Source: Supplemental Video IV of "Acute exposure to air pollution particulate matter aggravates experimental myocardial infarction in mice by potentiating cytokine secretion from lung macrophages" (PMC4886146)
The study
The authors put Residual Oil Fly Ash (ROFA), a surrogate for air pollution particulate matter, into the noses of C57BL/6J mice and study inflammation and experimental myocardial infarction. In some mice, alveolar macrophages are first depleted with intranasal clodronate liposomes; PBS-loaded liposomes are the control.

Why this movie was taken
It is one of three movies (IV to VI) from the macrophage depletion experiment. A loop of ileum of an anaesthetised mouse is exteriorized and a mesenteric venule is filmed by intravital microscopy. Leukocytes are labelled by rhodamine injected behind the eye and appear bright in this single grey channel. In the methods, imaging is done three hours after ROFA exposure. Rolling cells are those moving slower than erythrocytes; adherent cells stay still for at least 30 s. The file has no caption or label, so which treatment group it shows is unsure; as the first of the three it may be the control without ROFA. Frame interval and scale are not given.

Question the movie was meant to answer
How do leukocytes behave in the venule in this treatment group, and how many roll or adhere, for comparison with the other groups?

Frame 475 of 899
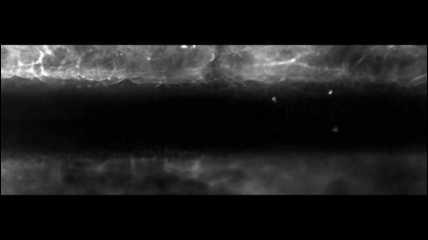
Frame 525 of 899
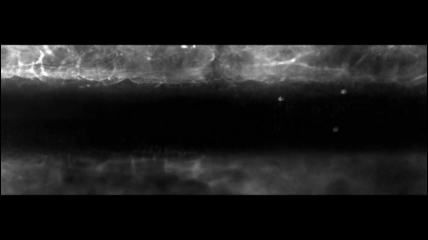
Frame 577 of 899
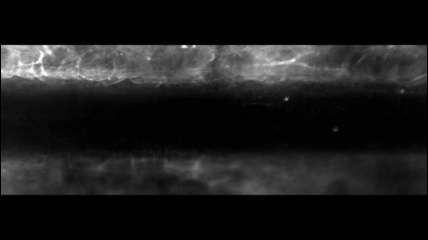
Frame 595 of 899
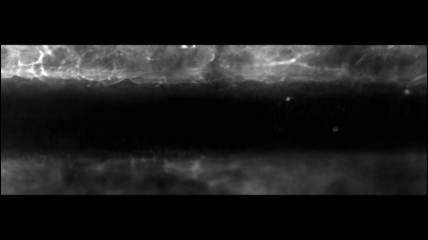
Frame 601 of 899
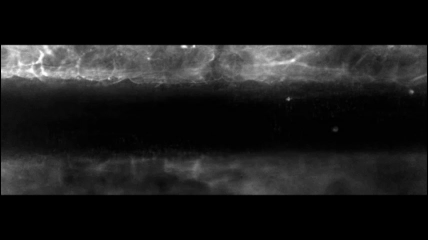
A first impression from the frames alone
Rolling speed seems set by place: two slow zones separated by a fast gap. Seen: the roller caught near 461 crept for about 180 frames, sped up roughly threefold from about nine to ten diameters upstream of the fixed cell's level (641 to 705), then slowed again near that level (705 to 743). The small cell first seen at 705 crept to nearly the same starting point, smeared at 794, crossed the gap by 820 and slowed near the fixed cell's level. The trailing pair member (after 57) and the long-lived roller (after 410) both vanished near the start of this gap. Two captures (by 461 and by 705) lie close together in the upstream slow zone. Inference: an alternation of sticky and poorly sticky endothelium, or of low and high wall shear, would explain slips that the notes assign to single cells. Against it: the leading pair member slipped before the gap (27 to 52) and moved slowly within part of it (52 to 77).

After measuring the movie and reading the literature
Rolling white cells slow at shared wall spots
In one inflamed mouse vein, white blood cells rolling along the same narrow lane seconds apart tended to speed up and slow down at the same places, but in the control vein where this was first suspected the speeds did not match and only the places where cells let go lined up.

The first reader proposed that rolling speed in this venule is set by place: two slow zones with a fast gap. The test this needs is whether different cells share a speed profile, and in movie IV (saline plus PBS liposomes) it failed. Only 4 of 9 same-lane pairs agree, and the two longest overlaps disagree (r=-0.40 and -0.58). All upper rollers together give r=0.10, p=0.31. A higher value I first obtained for one pair depended on joining two tracks across an unseen leap, and I withdraw it.

The single-cell events are mostly real. The main roller crept, ran 3 to 4 times faster between x 293 and 326, then slowed. The small cell crept and sped up, but the similar cell beyond the gap did not creep again. Some changes coincided in time: three cells changed together near frames 31-39 and again near 751, which points to flow surges as well.

One spatial pattern does remain in IV. Three of three rollers in one lane were lost at x 292-295, and three of four in another at x 334-336. Chance rarely gives this, but I chose the lanes after looking, and there are only seven cells.

Movie V (ROFA plus PBS liposomes) gave the stronger test. With the common time course removed, 20 of 24 same-lane pairs, from 25 cells, have positively correlated speed profiles (r=0.56). Using each cell once, 8 of 11 pairs are positive, mean 0.48, p=0.001. Shifting a profile by 20 px abolishes the match, and no single stretch of vessel carries it. At 4-8 px sideways the correlation is about zero, and masking stationary spots leaves about 0.5. Four pairs disagree, two strongly, and many pairs lie in one band of the vessel. The TNF-alpha movie is weak and the short ROFA movie has too few pairs. So the claim covers one vessel.

What is seen is speed tied to place within narrow lanes. The cause is untested. Uneven endothelial adhesiveness is my favoured inference; fine wall relief is a serious rival. No adhesion molecule was imaged in these vessels.

The source paper gives counts and velocities averaged over 100 micrometres; Figs 2, 3, 4 and 6 and the supplement passages show no speed against place. The nearest paper opened reports hot spots for lymphocyte crossing, not rolling. I score this a new case of a known kind. Longer films followed by P-selectin and border staining would decide it.

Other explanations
1. Shared flow surges. For: steps synchronous in V (r=0.20, null 0.00±0.009); joint slips in IV near 31-39 and 751. Against: removing common time leaves the effect in V. In IV this is as good an explanation of the speed changes as place; about 0.45 there.
2. Local shear from fine wall relief such as nuclear bulges. Whole-vessel narrowing is unlikely because r is near zero at 4-8 px, but fine relief is not excluded; about 0.35.
3. Random slips of single cells. Rejected in V (11 disjoint pairs, p=0.001); in IV not rejected for speed (4 of 9 positive), and only post hoc for release sites; about 0.4 in IV.
4. Tracking or optical artefact. Fixed spots masked, r about 0.5; no single stretch carries it. Lost cells in IV vanish within a source image or two, and two others stay visible past x 336. About 0.1.
5. Recording gap. Two bright cells appear mid-field in one source image near 457; a gap there is not excluded. At 33-39 slow bystanders move normally.

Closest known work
Nearest opened: PMC9715433 (passages): hot spots where T and B cells cross lymph-node venule walls; it cites neutrophil hot spots. Same: successive cells share places. Differs: crossing, not rolling speed. Left as new: a lane-resolved match of rolling speed between cells in one mesenteric venule.
PMC1839892 (passages): jerky rolling as stochastic bonds. Same: fluctuating speed. Differs: no wall map in the passages read.
PMC4740757 (keyword search, no match; abstract): endomucin limits adhesion.
PMC5349612 (not opened; abstract): adhesion map on the rolling cell, not the wall.
From memory, untested: work on velocity variation along venules and uneven P-selectin probably reports place-dependent rolling; ten searches did not return it.

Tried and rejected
Shared speed profile in IV: failed overall and within lanes, 4 of 9 pairs. My earlier r=0.80 for trapped roller and small cell: withdrawn, it depends on an unseen leap. Timing as sole cause in V, fixed debris, one dominant cell or stretch: tested, effect stays. Replication: II too few pairs, III weak. Positive control: injected 3-fold profile gives r 0.52-0.65, 1.5-fold 0.01-0.33, so small effects can be missed. Not possible here: staining, free-flow speed map, more vessels per treatment.

